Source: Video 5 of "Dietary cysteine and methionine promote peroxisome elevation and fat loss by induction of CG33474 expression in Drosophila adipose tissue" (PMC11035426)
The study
The authors feed Drosophila different diets and amino acids and study peroxisomes and stored fat in adipose tissue. They also express the fly gene CG33474, or its human homolog PEX11G, in fly tissue and cultured cells.

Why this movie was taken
It is the live-imaging part of the work on peroxisomes and lipid droplets in human U2OS cells, chosen because they are flat. The cells were transfected with a PEX11G-GFP plasmid. Green is PEX11G-GFP, used here to tag peroxisomes; red is LipidTOX, which stains neutral lipids (lipid droplets). Methods describe oleic acid treatment for lipid droplet assays, but the legend of the matching figure does not mention it. Single panel, no untransfected control, no scale bar. The printed clock runs from 00:00 to 16:35 over 200 frames; its units are not given, but minutes:seconds (about 5 s per frame) is likely. The paper describes the imaging as lasting about 60 min, which does not match this reading.

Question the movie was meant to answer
How are the green and red signals positioned relative to each other, and does this change over time?

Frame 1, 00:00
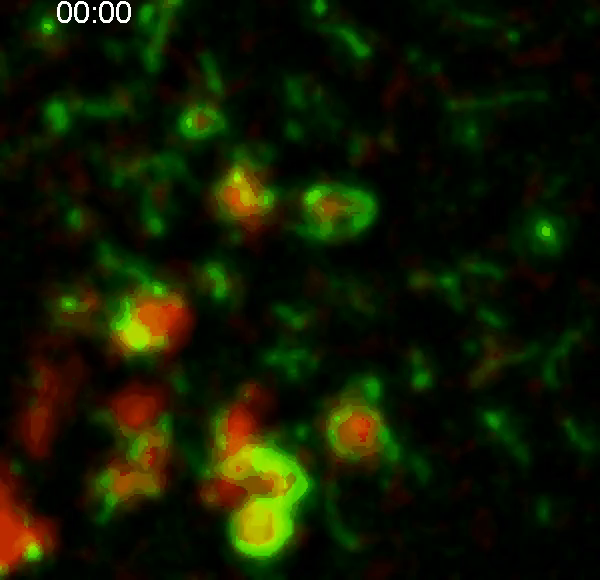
This is part of a flat human U2OS cell. Its lipid droplets store neutral lipid under a phospholipid monolayer, and its peroxisomes are membrane-bound organelles that oxidise certain fatty acids, notably very-long-chain ones. From other work, peroxisomes touch droplets at tethered contacts where fatty acids can pass across, and PEX11 proteins shape the peroxisome membrane, promoting its elongation and division. The experiment asks whether membranes carrying PEX11G-GFP stay with LipidTOX-stained droplets or only meet them in passing.

At the start, the PEX11G membranes are in two states. Many are dim puncta and thin tubules scattered through the cytoplasm with little lipid beside them; the tubules fit elongated peroxisomes, perhaps exaggerated by the extra PEX11G. Others lie against lipid: several form complete or partial rings around LipidTOX cores, and the strongest signal curves around lipid in a hooked, lobed structure. Association is uneven, as some lipid bodies have PEX11G on one side only and others have almost none.

The rings could be peroxisomes wrapped around droplets, or overexpressed PEX11G sitting on the droplet surface or another membrane. Overlap alone cannot separate these, because blur can merge neighbouring organelles, and one frame cannot show whether the contacts last.

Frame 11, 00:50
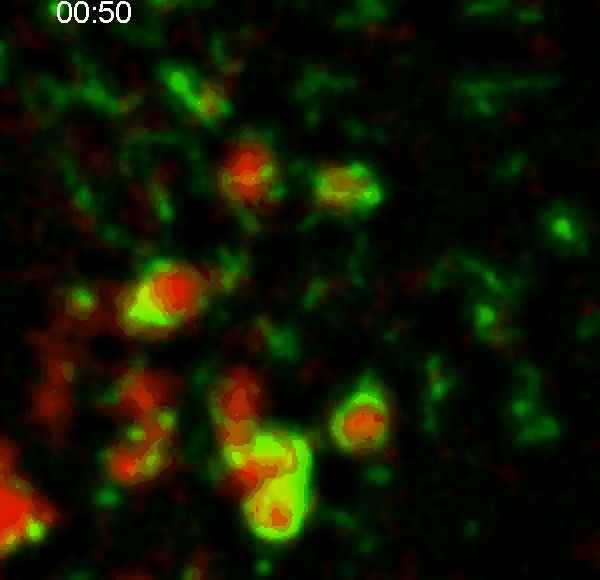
The lipid-associated PEX11G membranes hold their partners over this interval, while the dispersed ones rearrange. One large droplet keeps a thick PEX11G cap on the same flank at every step, although droplet and cap shift together by a good part of their width. The upper droplet and its coated neighbour shift in the same direction by nearly as much, so this part of the cell is probably flowing or drifting, and the shared movement says little about attachment. The unchanged flank is the better evidence for a physical link, either tethers or PEX11G on the droplet surface itself. A neighbouring droplet near the hooked cluster also keeps its ring, and the cluster stays joined around its lipid.

Other associations are looser. The oval ring draws in to a smaller, patchier body around its lipid, and a droplet beside it loses most of its overlapping PEX11G early, keeping only a weak rim. A small ring becomes an elongated PEX11G body beside a lipid spot late on; it may have opened or simply tilted, since a single focal plane cannot tell these apart. Free puncta and short tubules change shape and place within seconds, if the clock is minutes:seconds, though one long tubule persists.

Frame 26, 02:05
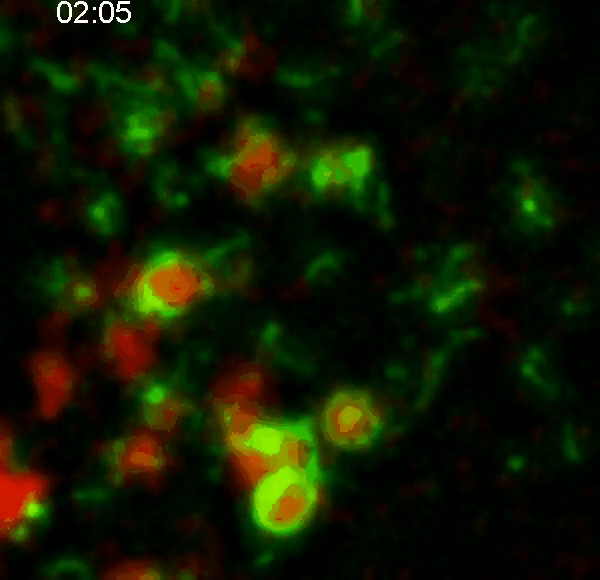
PEX11G membranes stay with their lipid partners while rearranging around them, so the attachment appears durable but not rigid. The large droplet keeps its cap on the same flank throughout, and by the end that cap is a thinner crescent extending further around the lipid. In the hooked cluster, the lower lobe resolves into a clear ring around a lipid core while the upper arm thins. Membrane sliding over the droplet or droplet rotation could produce either change.

The neighbouring ring is more changeable. At 01:15 it looks open, with a tubule running outward from it; by 01:40 the ring looks closed again, with a tubule lying alongside. This could be a peroxisome extension or a separate one passing by. By 02:05 its rim is dimmer and PEX11G overlaps the core, possibly because another level of the droplet is in focus.

Several lipid bodies near the large droplet separate and shift while carrying little PEX11G, so droplets remain unequal in recruiting it.

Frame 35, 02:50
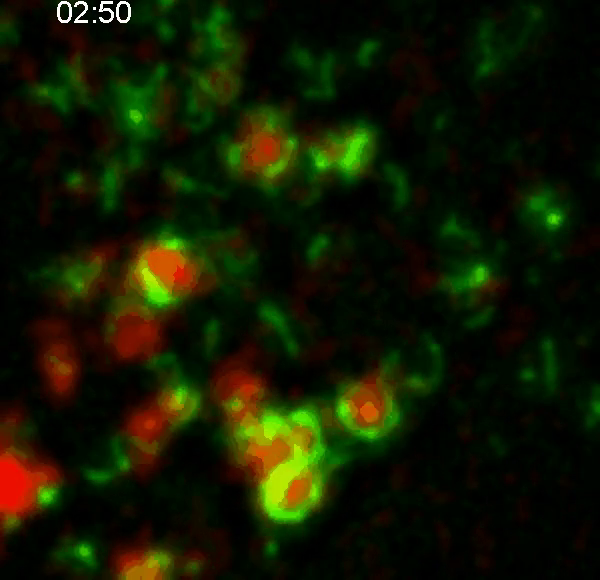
PEX11G membranes keep their lipid partners through another 45 clock units, and what changes is how each coat is spread over its droplet. The ring beside the hooked cluster, whose core was overlain by PEX11G at 02:05, shows a distinct rim again by 02:20 and keeps it to 02:50. That recovery favours a focus shift or rotation of an intact shell over loss of the coat.

On the large droplet, PEX11G briefly surrounds more of the lipid at 02:20, then resolves into a heavy cap on the usual flank plus a smaller patch at the opposite edge. Such uneven coverage fits several peroxisomes clasping one droplet, or PEX11G-rich patches on its surface. As the field drifts, another large droplet comes into view below the small lipid bodies around 02:20, already carrying PEX11G on part of its edge, so coated droplets are not confined to the original group.

Within the cluster, the lower ring holds its lipid while the upper arm reshapes into smaller loops around lipid. Nearby, a PEX11G punctum that sat beside a small lipid spot spreads into a partial ring over it, possibly a contact expanding, though tilting could look the same. Free tubules keep rearranging.

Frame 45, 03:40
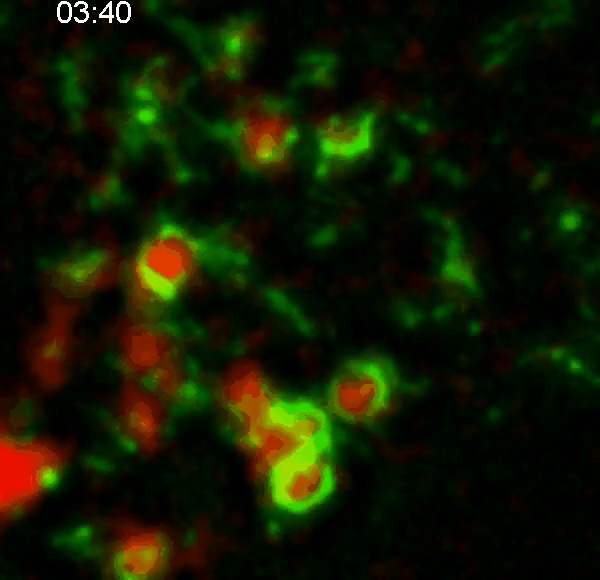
The PEX11G membranes keep their droplets while their coats turn or spread around them. The large droplet still has its cap, but between 03:05 and 03:40 the cap swings some 30–40° around the lipid toward the small lipid bodies; the droplet may be rotating, or the membrane sliding over it. The cluster's lower ring still encloses lipid, and the very large lipid body at the edge of view keeps one PEX11G punctum on the same side throughout, which looks like a stable docking site.

The ring beside the cluster redistributes its coat. A tubule reaches out from its far side around 03:00 to 03:05, PEX11G then builds up there, and by 03:40 that flank is thickest while the opposite rim is thin. The tubule may have been drawn onto the droplet, although rotation of an uneven shell would look similar.

The small partial ring I suggested might be an expanding contact loses its ring shape by about 03:25 and becomes puncta and a short strand. PEX11G still lies against the same small lipid bodies at 03:40, so the contact changes form and is not clearly lost. Farther away, a two-lobed PEX11G body becomes a cup around faint lipid.

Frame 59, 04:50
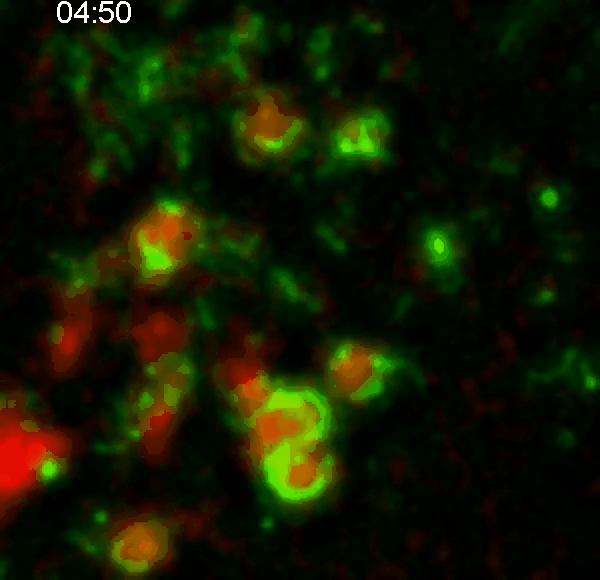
PEX11G membranes keep their established lipid partners, and one droplet's coat briefly closes. From about 03:50 to 04:20 the large droplet is ringed almost completely, with the heaviest PEX11G still on the side its cap had swung to; by 04:50 the rim is patchier and PEX11G overlies part of the core, probably through tilt or focus. Among the small lipid bodies below it, PEX11G that has stayed nearby brightens from about 04:05 as puncta in the gap between two of them, and still lines that gap at 04:50. Peroxisomes may be docking there again, though they could also be crowded together without tethering.

In the hooked cluster, the upper arm resolves into an arc around a second lipid core, so an S-shaped PEX11G band now clasps two neighbouring droplets. It could be one membrane or several abutting peroxisomes. The neighbouring ring's thick flank gives way to a patchier rim with a tubule reaching outward, so its coat is still being redistributed.

Away from lipid, a branched tubular PEX11G body compacts into one bright punctum, consistent with retraction or a tubule turning end-on. The edge droplet's punctum stays docked.

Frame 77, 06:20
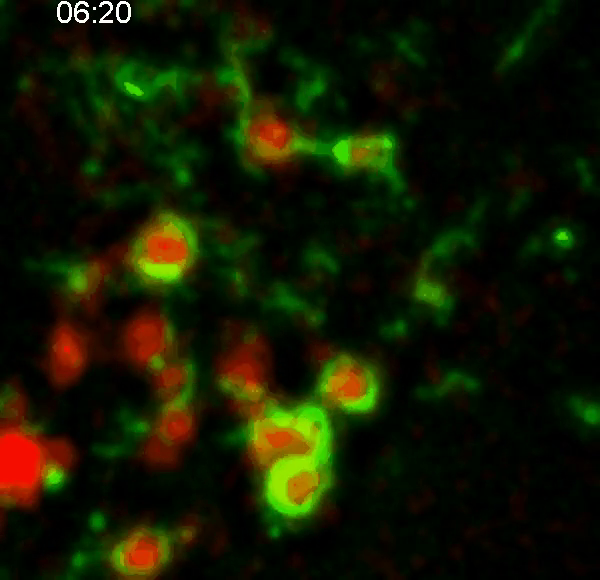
A PEX11G membrane reaches from one lipid-associated body to another. At 05:25 to 05:30 a thin spur projects from the upper droplet's coat toward the neighbouring PEX11G body, with a gap still open at the far end; the gap fills over the next few steps, and by 05:50 a tubule spans it. That order suggests a peroxisome extension growing from the upper droplet's side, though a separate peroxisome lining up in the gap could look continuous. The span is still there at 06:20, as the neighbouring body stretches and gains a bright knob at the junction. Nothing here shows lipid moving through it.

Established coats persist. The large droplet keeps its heavy cap, and by 06:20 a thinner rim again closes around the lipid; the ring beside the cluster shows its outward tubule until 05:30, loses it by 05:35 and is a full rim by 05:50. The S-shaped band still holds two droplets, and a short PEX11G spur appears on the cluster's side facing the small lipid bodies. Among those bodies, the gap puncta give way to a strand along their flank plus a remaining punctum, so PEX11G stays nearby but shifts position.

The compacted free punctum re-extends into a curved tubule, so its compaction was reversible, whether by retraction or tilt.

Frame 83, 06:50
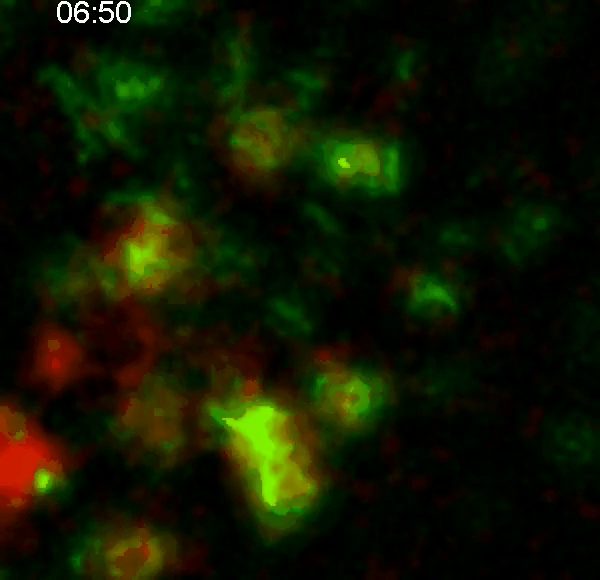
The PEX11G membranes keep their lipid partners, and the sudden loss of rims at 06:25–06:30 and again at 06:50 is a focus shift, since structures across the whole field blur together and the first episode reverses by 06:35. Once refocused, the large droplet still carries its cap, now turned slightly around its flank, the ring beside the cluster is closed, and the tubule still joins the upper droplet to its neighbour through 06:45. That bridge is therefore not a momentary crossing.

The cluster does remodel. Between 06:35 and 06:45, PEX11G that arced around the upper lipid gathers into a compact mass over it, while the lower ring keeps its lipid. Membrane may be sliding or folding over the droplet, or the pair may be rotating.

At 06:50, PEX11G overlies the large droplet's core while its lipid is blurred. This level may graze the coated surface, supporting focus as an explanation for earlier covered cores, though blur contributes.

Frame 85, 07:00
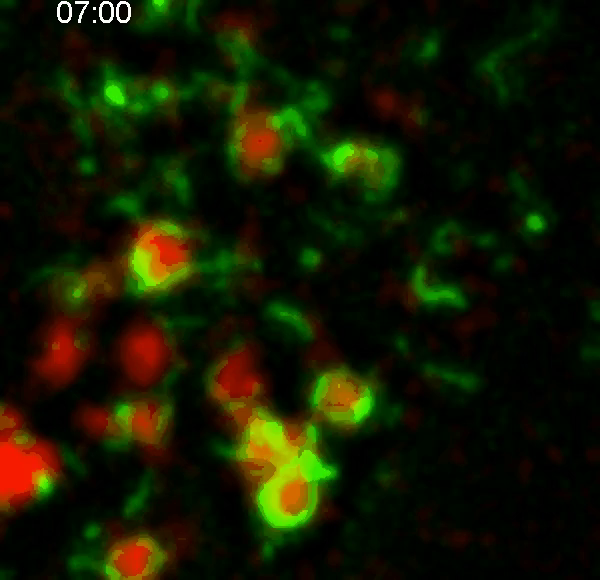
The PEX11G coats come through the defocused spell with their lipid partners unchanged, so these associations outlast the loss of view. The field is still soft at 06:55. When it sharpens at 07:00, the large droplet again has a lipid-filled core with its heavy cap on the usual flank, and the ring beside the cluster is back with its rim thickest on two sides. PEX11G covered the large droplet's core only while defocused, which suggests the coat curves over the droplet as a shell or cup, though blur adds to that overlap.

In the cluster, the lower ring closes around its lipid with a short PEX11G projection at its shoulder, while the upper mass is dimmer and more spread out. Some of its earlier compaction was therefore probably focal. The lipid body just above has little PEX11G, so recruitment remains selective. A curved tubule lies beside the upper droplet, facing its neighbour, but a continuous bridge is no longer clear.

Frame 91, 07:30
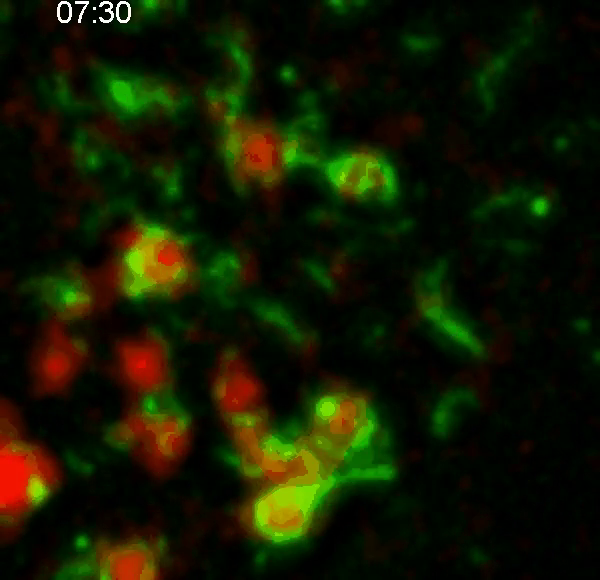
The PEX11G membrane around the cluster's lower droplet is now drawn out into a long tubule while still enclosing its lipid. The shoulder projection seen at 07:00 lies along the gap to the neighbouring ring at 07:05, then reorients; from 07:15 it points away from the cluster, reaching nearly full length by 07:20 and persisting to 07:30. The coat tapers into its base, which suggests a continuous peroxisomal membrane, perhaps pulled along a microtubule as peroxisomes are in other mammalian cells. That would favour a wrapped organelle over PEX11G merely coating the droplet's monolayer, although a separate tubule could abut the ring.

By 07:30 the neighbouring ring's rim is uneven, with a bright punctum on one side and PEX11G strands running from its other flank toward the tubule. The link between the upper droplet and its neighbour is clear again, so that connection persists or re-forms.

Away from lipid, a compact PEX11G body briefly joins a nearby tubule by a thin thread at 07:25, which could be contact or overlap.

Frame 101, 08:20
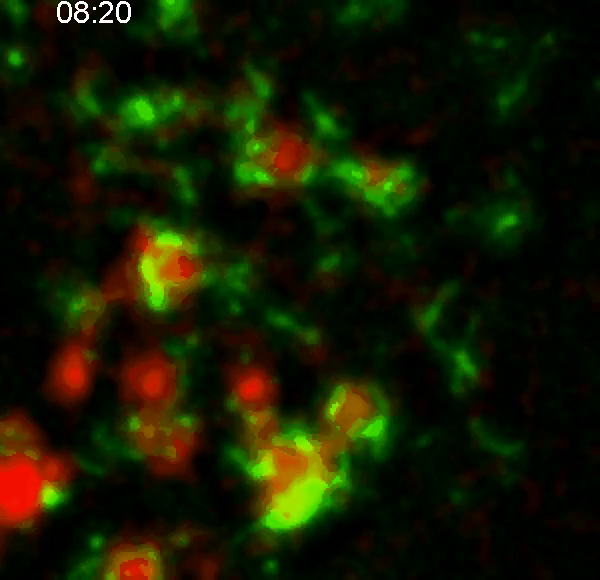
The PEX11G membrane on the cluster's lower droplet pulls in its long tubule and changes from a ring to a one-sided cap. By 07:40 the tubule is a short spur. From 07:45 a dense band covers the outer flank while lipid sits mainly on its inner side, an arrangement kept to 08:20. Retracted membrane may have added to the cap, although rotation of an uneven shell would look similar. A thin strand persists between cluster and neighbouring ring until about 08:05, so part of the extension may have detached or been a separate peroxisome.

The upper droplet gains a partial PEX11G rim from 08:05, thickest on the flank away from its neighbour by 08:20. Their bridge is clear through 08:00 but intermittent afterward. The large droplet's cap and the edge droplet's docked punctum persist.

Away from the cluster, a tubule curls into a near-closed loop at about 08:05 and reopens by 08:10. One arm stays beside the same faint lipid spot from 07:50 to 08:15, before and after the loop, so the membrane changes shape without clearly losing that neighbour.

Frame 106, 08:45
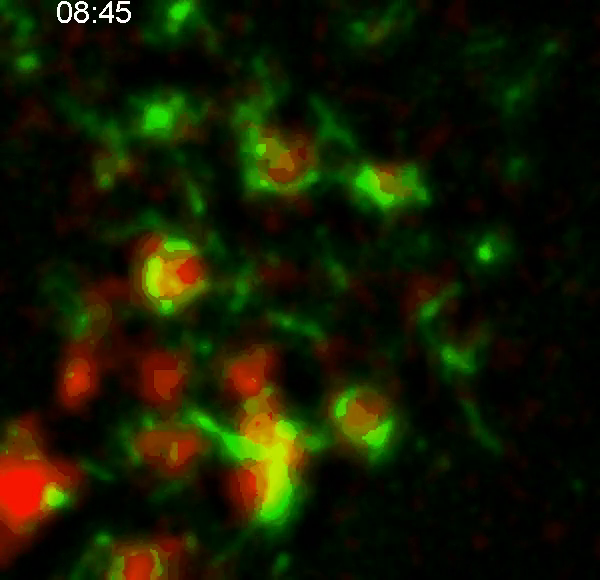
The cluster's PEX11G coat swings around its lipid and a short spur on its flank lengthens, so the attachment holds while its geometry changes. The cap spreads into an oval with a paler centre at 08:30. By 08:35 it is a slanted band with a lipid lobe exposed on its inner side, and by 08:45 the band stands nearly upright with that lobe still against it. The coated droplet probably rotated, though a second droplet entering the plane could also account for the lobe. A field-wide focus loss at 08:40 hides part of the turn.

The extension is not built from nothing: PEX11G has projected as a short spur from that side of the cluster since about 05:25, and between 08:35 and 08:45 it becomes a long tubule reaching toward the small lipid bodies. A thinner strand also trails from the cap's opposite end from about 08:25. Extension and retraction therefore seem repeatable here, which fits peroxisomal membrane better than a static surface coat, but a separate peroxisome docking end-on is possible.

The neighbouring ring keeps its lipid, with two thick patches on opposite sides, as its gap from the cluster clears. The large droplet's cap and the edge droplet's docked punctum also persist.

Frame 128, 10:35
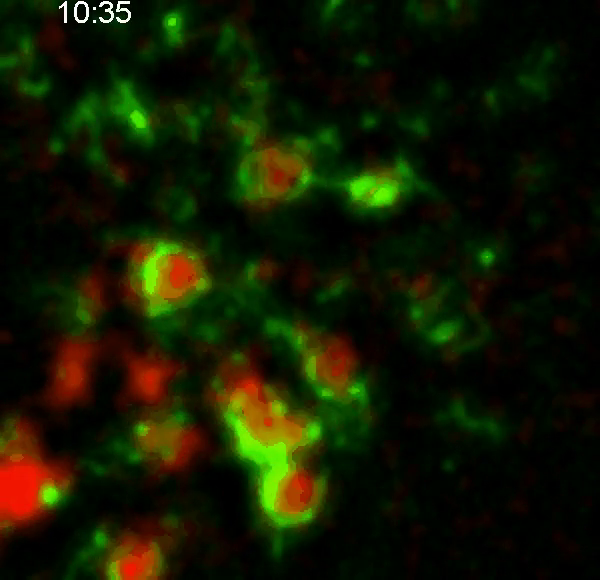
The cluster's PEX11G coat appears to turn around its lower droplet without letting go. At 08:45 lipid lay on one side of the band. By 09:20 PEX11G covers the core, and by 09:35 the lipid has re-emerged on the opposite side, cupped by a thick crescent at 10:35. Passing through a covered-core stage fits a cap swinging across the droplet's face, by rotation or by sliding membrane, though a second droplet could have replaced the first in this plane.

The long extension shortens to a broad wedge by 09:05 and is absorbed into the band's flank by 10:00, a second apparent retraction. That band now runs up beside the lipid chain above, reaching lipid that earlier had little PEX11G.

In the neighbouring ring, the lipid moves ahead of part of its coat. A PEX11G tubule trails from it at 09:35 to 09:45; between 10:15 and 10:35 the lipid travels most of its coated width, the large and upper droplets barely moving, while the PEX11G close around it falls by about 40% and strands drag behind. That fits motor pulling or a release of tension on a loosely held coat, though slight defocus adds to the fading. The upper droplet's bridge is clear again at 10:35, and the large droplet's cap and the docked punctum persist.

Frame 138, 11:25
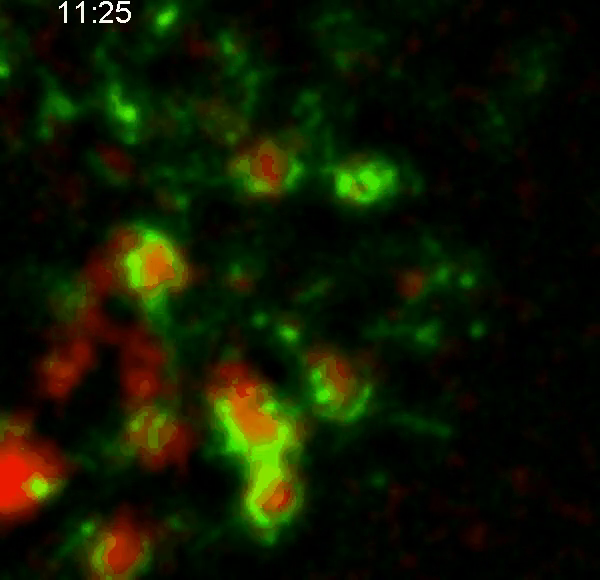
The PEX11G coat in the cluster closes around its upper lipid while keeping hold of the lower droplet. At 10:35 it mainly lined one flank of the upper lipid, with a lipid lobe jutting out on the other side, tipped by a PEX11G spot. By 11:00 that lobe is drawn in, and from then to 11:25 PEX11G lines both flanks, forming a cup joined by a thick neck to the lower droplet's coat. The spot-bearing membrane may have been pulled inward, or the assembly may have turned. The upper lipid looks more continuous, but tight packing would explain that without droplet fusion.

The neighbouring ring has a strong lower crescent and a nearby tubule at 10:45–10:50; the tubule is gone by 11:00 and the coat becomes patchy. The upper bridge is clear through 10:50 but not at 11:25, while the body it joined opens into a lobed ring with little lipid signal inside. The large droplet keeps its cap and gains a PEX11G tail below by 11:25, and the edge punctum stays docked.

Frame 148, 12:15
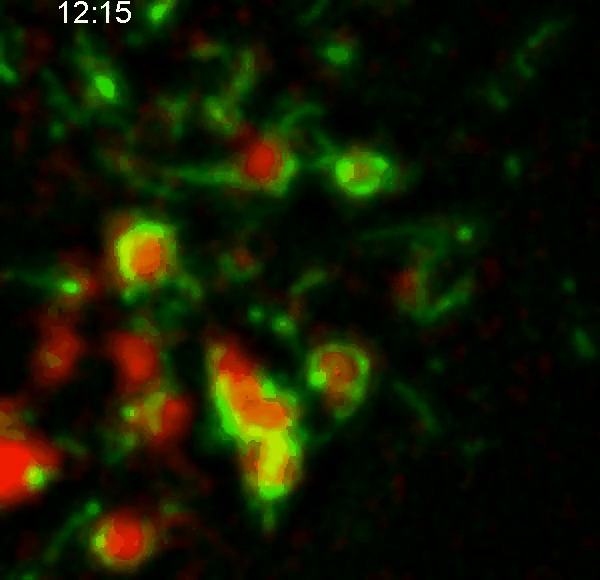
The cluster compacts while its PEX11G coats stay on their lipid. Between 11:35 and 11:40 the neck joining the two coated droplets shortens, and the lower one then sits directly against the upper. The membrane between them may have contracted, or the pair may have tilted. Along the upper lipid, PEX11G reaches nearer the free tip by 12:15, so that cup probably extends or has turned into view.

The lower droplet's exposed lipid switches sides repeatedly: one flank through 11:35, the other at 11:40, back by 11:50, across again at 12:05, with PEX11G over the middle at 12:15. Such rocking, or small focus shifts, weakens my earlier reading of a directed swing of the coat.

The neighbouring ring regains a nearly complete rim, so its patchiness was not lasting coat loss. The upper droplet has a tubule trailing from the side away from its partner, and the partner's PEX11G ring now encloses faint lipid. The large droplet's coat and the docked punctum persist.

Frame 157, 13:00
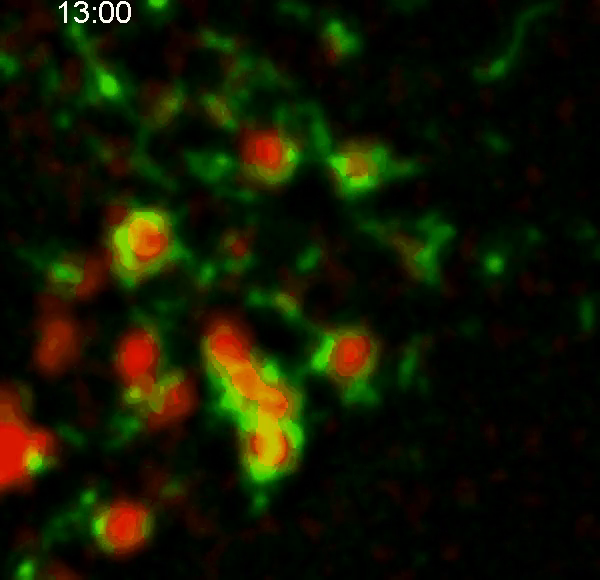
The PEX11G membranes redistribute over lipid without abandoning it, most clearly on the ring beside the cluster. Its nearly complete rim becomes patchy by 12:30, with PEX11G extending below the droplet, and by 13:00 the lipid core is sharp, with a thick patch on the cluster-facing flank, another patch below and only a faint rim elsewhere. The coat may be sliding or separating into several peroxisomes, although droplet rotation or a small focus change could also expose the core.

In the cluster, PEX11G keeps lining the upper lipid's outer flank, with a compact spot opposite. The lipid looks beaded at 13:00, favouring closely packed droplets over a fused one. The lower droplet's exposed lipid still alternates between one flank and both, supporting rocking or focus shifts over a directed turn.

The upper droplet's trailing tubule breaks up into separate patches, while its partner's closed ring becomes lopsided. The large droplet's coat and the docked edge punctum persist, so stable association coexists with rapid reshaping.

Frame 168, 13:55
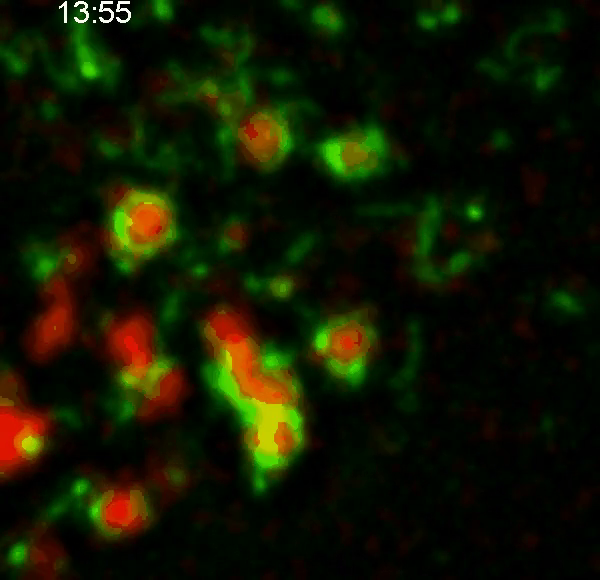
The ring beside the cluster rebuilds a more continuous coat, so its earlier patchiness was again not lasting loss of PEX11G. At 13:10 its cluster-facing patch is drawn out as a short spur; by 13:30 a bright arc hugs that flank instead, and by 13:35 the rim nearly encircles the lipid. The spur may have been pulled onto the droplet, though a tilting shell could look similar. By 13:55 two patches stand out on a fainter rim.

The upper droplet's PEX11G is less settled: a patch overlies its dimmed lipid at 13:20, then a thin one-sided rim returns from 13:30. The lipid dimming probably reflects focus. Its partner stays coated, with no clear bridge between them.

In the cluster, PEX11G covers much of the lower core at 13:20–13:45 before lipid reappears on one flank, more of the same rocking. A small tail persists below. Away from large droplets, a branched PEX11G body opens into a hook while faint lipid signal stays beside its shaft, so the membrane reshapes without clearly leaving that lipid. The large droplet's cap and the docked edge punctum persist.

